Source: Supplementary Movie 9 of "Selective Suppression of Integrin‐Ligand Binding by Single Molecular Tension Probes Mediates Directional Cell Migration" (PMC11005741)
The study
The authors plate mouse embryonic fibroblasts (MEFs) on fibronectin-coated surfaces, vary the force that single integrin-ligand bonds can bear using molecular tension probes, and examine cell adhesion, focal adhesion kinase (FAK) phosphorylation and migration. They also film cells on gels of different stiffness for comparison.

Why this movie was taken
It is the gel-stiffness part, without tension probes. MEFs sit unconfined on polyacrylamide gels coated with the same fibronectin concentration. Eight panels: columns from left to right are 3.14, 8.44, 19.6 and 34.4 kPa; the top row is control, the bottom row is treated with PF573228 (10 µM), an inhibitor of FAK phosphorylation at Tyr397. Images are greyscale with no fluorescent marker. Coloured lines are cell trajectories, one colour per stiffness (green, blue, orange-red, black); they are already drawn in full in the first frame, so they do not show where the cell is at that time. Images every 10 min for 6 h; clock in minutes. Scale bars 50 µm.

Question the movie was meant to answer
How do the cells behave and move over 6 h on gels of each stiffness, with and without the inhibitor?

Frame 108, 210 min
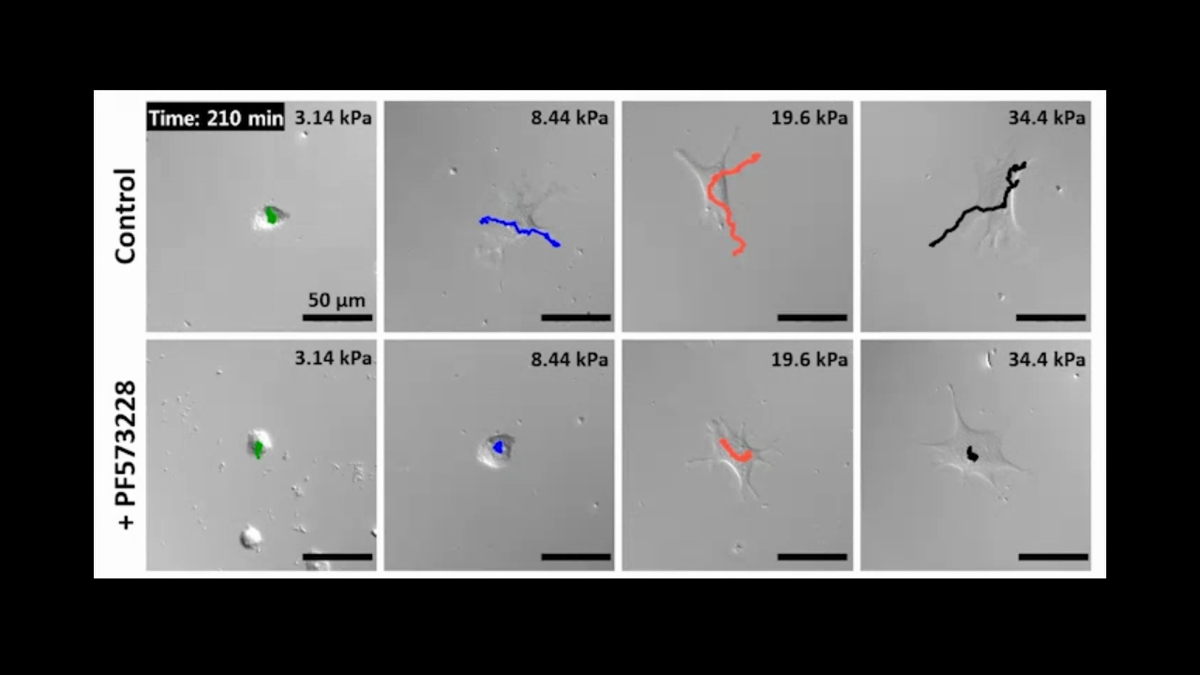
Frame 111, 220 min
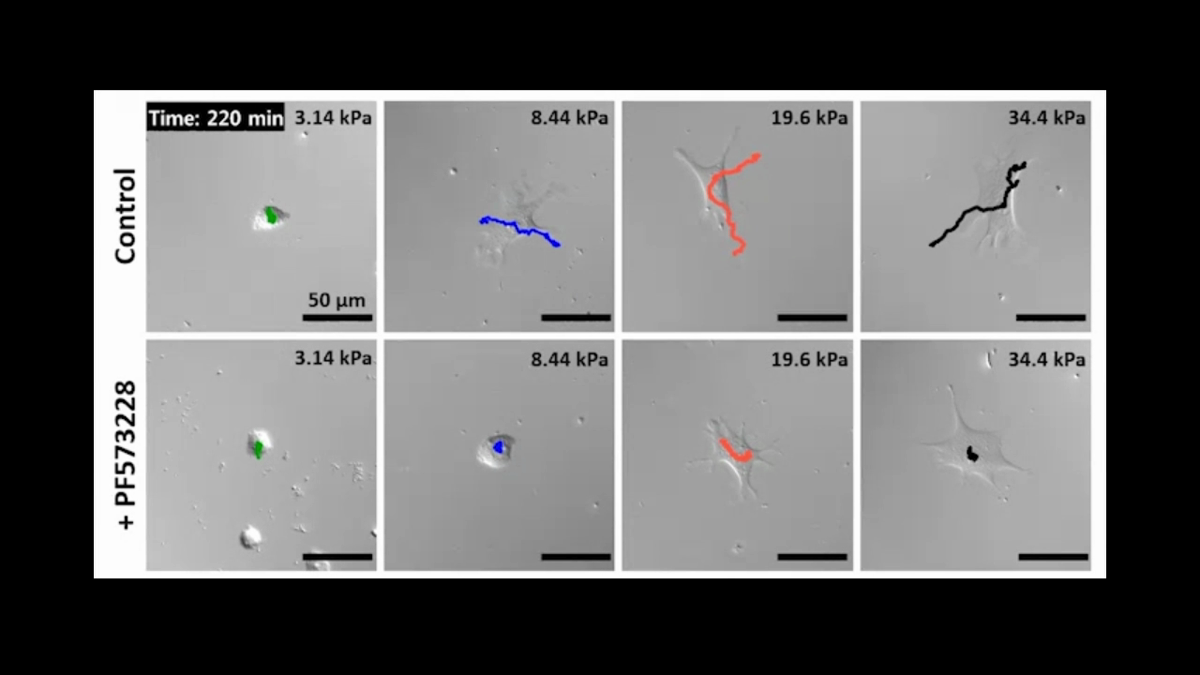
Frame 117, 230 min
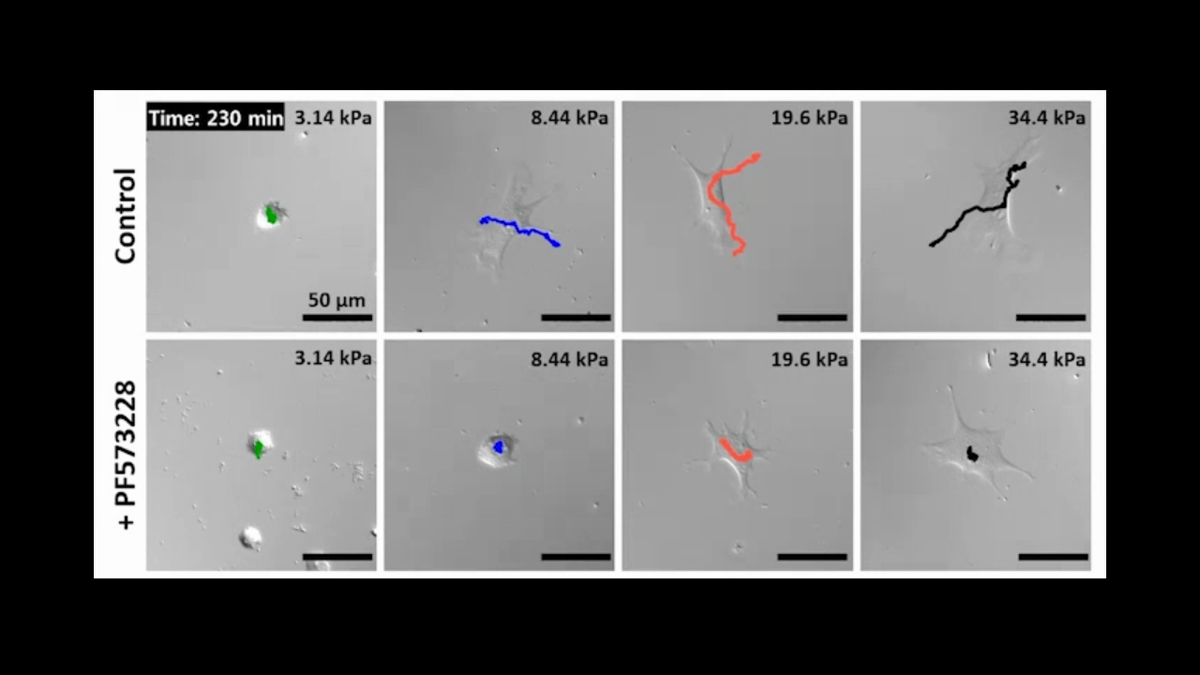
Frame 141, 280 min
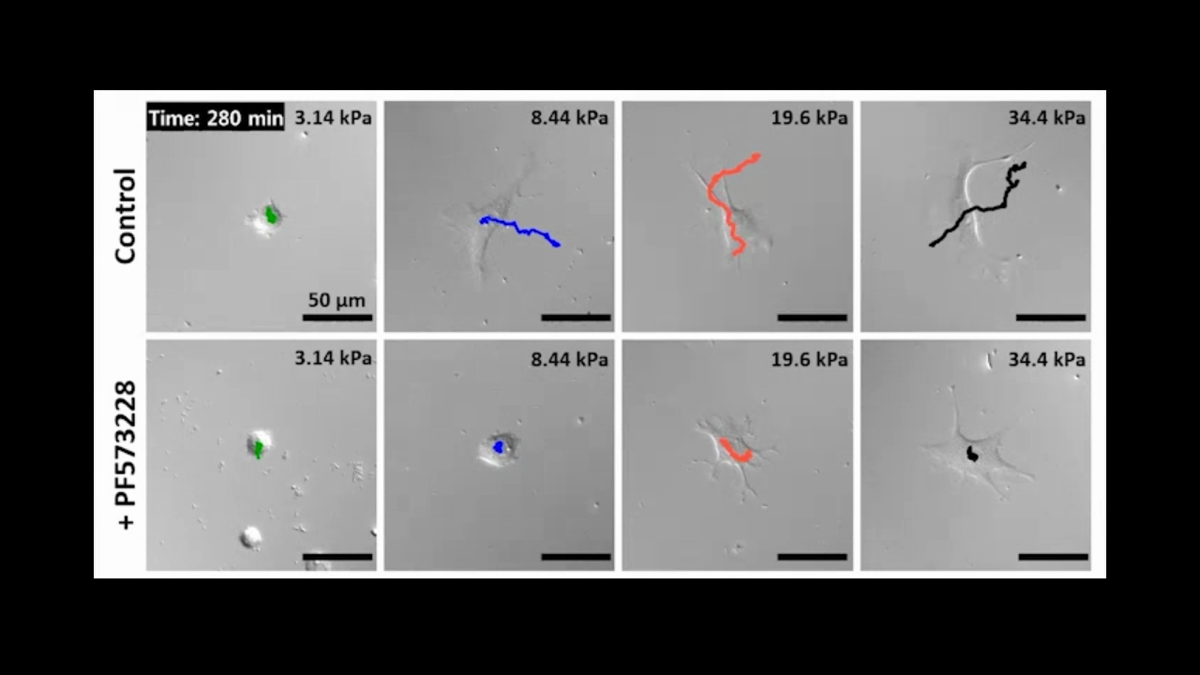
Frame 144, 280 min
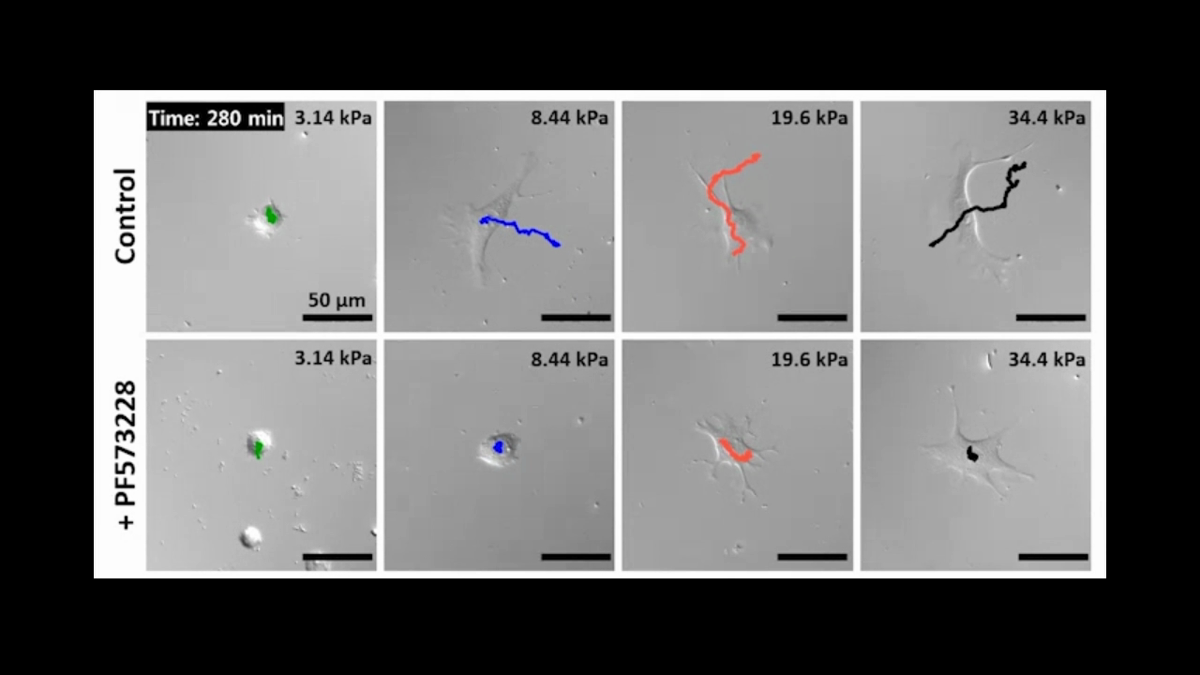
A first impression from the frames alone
The large displacement is preceded by a taut rear, and the earlier lower fan never becomes the front. Seen: one flank becomes smooth and concave at about 170–180 min and creeps until about 230 min. It then sweeps inward by tens of µm, mostly between 250 and 320 min. The fan at the lower end, the most obvious early protrusion, does not lead; a thin sheet opposite the taut flank does. Inference: polarity may be set by forming a contractile rear, with the front following, instead of by the most active protrusion. In other work, rear contraction can start polarisation in some cell types. That it happens here at high stiffness with FAK active is only a suggestion.

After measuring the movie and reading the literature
Fibroblast forms its curved back before running
One mouse fibroblast on a stiff gel formed a smooth, curved back edge about an hour before its fast run, but a leading protrusion was already advancing, and in three of four other moving cells measured the front went first.

The tests that would decide the claim (many 34.4 kPa cells, contractility and Rac reporters, local RhoA activation) cannot be run here. The one that can, comparing front and rear in the other moving cells, came out against it: rear-before-front was clear in 0 of 5 control cells.

In the single 34.4 kPa control cell, the right-hand sheet collapses between 150 and 170 min and leaves a smooth concave edge. It is no drift artefact, since nearby debris stays put. The edge creeps at 0.12-0.14 um/min until 230-240 min, then moves at 0.54-0.57 um/min until at least 340 min. The reader was right that the future back exists about an hour before the run.

The claim about the lower fan is wrong as written. The fan advances about 74 um between 80 and 340 min and started before the concave edge appeared. The cell body follows it for the first 33 um of the drawn path, and only then turns down-left for 62 um. The fan leads the first leg and becomes the lower horn of the crescent in the second.

As for the turn, the side facing the final direction is withdrawn when the rear forms, re-extends by 200 min, and jumps forward at 260 min. A lower-left protrusion is visible before the rear accelerates. Front and rear breaks overlap given 10 min sampling and compression that can hide thin sheets. Contractility of the edge is untested.

Other cells: at 8.44 kPa the front advanced about 20 um before the rear moved much; at 19.6 kPa the late leg began at the front with the old tail in place; the 56 pN cell extended its front sheet before or as its rear started; the FN cell is undecided. A long-lived concave rear is clear in 3 of 6 travelling control cells (34.4 kPa, 56 pN, FN), so it needs neither gel nor this stiffness. The inhibitor-treated 34.4 kPa cell has concave flanks and does not travel, so such a flank is not sufficient.

The paper shows the shape and track and plots persistence, but the passages read do not discuss edge order. That concave non-protruding regions come first and define the axis is already published for fibroblasts on fibronectin (PMC7463699). What remains is one example of a two-leg turn. The early rear is confirmed; the fan claim is not; rear-first control is unsupported.

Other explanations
1. A contractile rear sets polarity and the front follows. For: ridge at 170 min while the future front is withdrawn (37 px), re-extending afterwards; reported in fibroblasts by others. Against: fan advance from 80-90 min; rear creeps until a front sheet exists; front first in 3 of 5 moving control cells, 1 undecided, 1 mixed (this one); concave flanks without travel in the inhibitor-treated 34.4 kPa cell. About 25% for some causal role in this cell, about 10% as sole cause.
2. Front protrusion drives the run, rear passive. For: protrusion at 200 min, rear break 30-40 min later; other cells above. Against: front and rear breaks (240-250, 230-240) overlap within 10 min sampling; rear placed earlier. About 30%, overlapping with the best explanation.
3. A concave edge is only membrane between anchored arms and does not predict direction. For: PF573228 34.4 kPa cell (1 of 1) has concave flanks and no travel. Against: in the 3 control cells with a clear long-lived concave edge, that edge is the rear. About 20%.
4. Artefact. Fixed debris and agreement over bands reject it for the rear (<3%). Compression may hide or delay thin front sheets, so front timing is weak.

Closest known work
Nearest: PMC7463699 (opened; Rat2 fibroblasts spreading on fibronectin). States that spontaneous polarisation in spreading fibroblasts is 'predominantly initiated by establishing the cell rear that precedes the specification of the cell front', that non-protruding concave regions are the first event to break symmetry and define the axis, and that FAK-depleted cells make protruding poles separated by straight or concave sides. Same: fibroblast, ligand, spreading, concave edge, FAK link. Differs: knockdown rather than PF573228; no 34.4 kPa gel; no two-leg turn. Left as new: one example of such a turn on a stiff gel.
PMC5863766 (opened; Dictyostelium): rear retraction first in repellent, front first in attractant, at 1 s resolution; cites Cramer 2010 'Forming the cell rear first'. Guided cells of another kind.
PMC4796868 (passages opened): persistent fibroblast migration on fibronectin; no rear-first timing in the passages read.
PMC5039689 (not opened, abstract opening): keratocyte polarity and persistence depend on stiffness.

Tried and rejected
Image-axis kymographs mixed front and body, so the travel axis was used. A check thresholds were contaminated by debris and track residue; masked in a check. Front timing is noisy and not used to order the two edges at 230-250 min. The PF flank kymograph lost contrast after about 90 min, so the PF comparison rests on images. In a check the trailing-edge values after mid-movie jump because tails and the drawn track break the mask; only the early front/rear values are used. FN thresholds disagree (front 48-52 or 22-30 px at frames 29-59), so it is counted undecided. Movie 8 clock detection failed, so frames are quoted. Movies 6 and 7 set aside. Tests that could not be run: many 34.4 kPa cells, myosin/RhoA/Rac reporters, local RhoA activation, faster sampling.

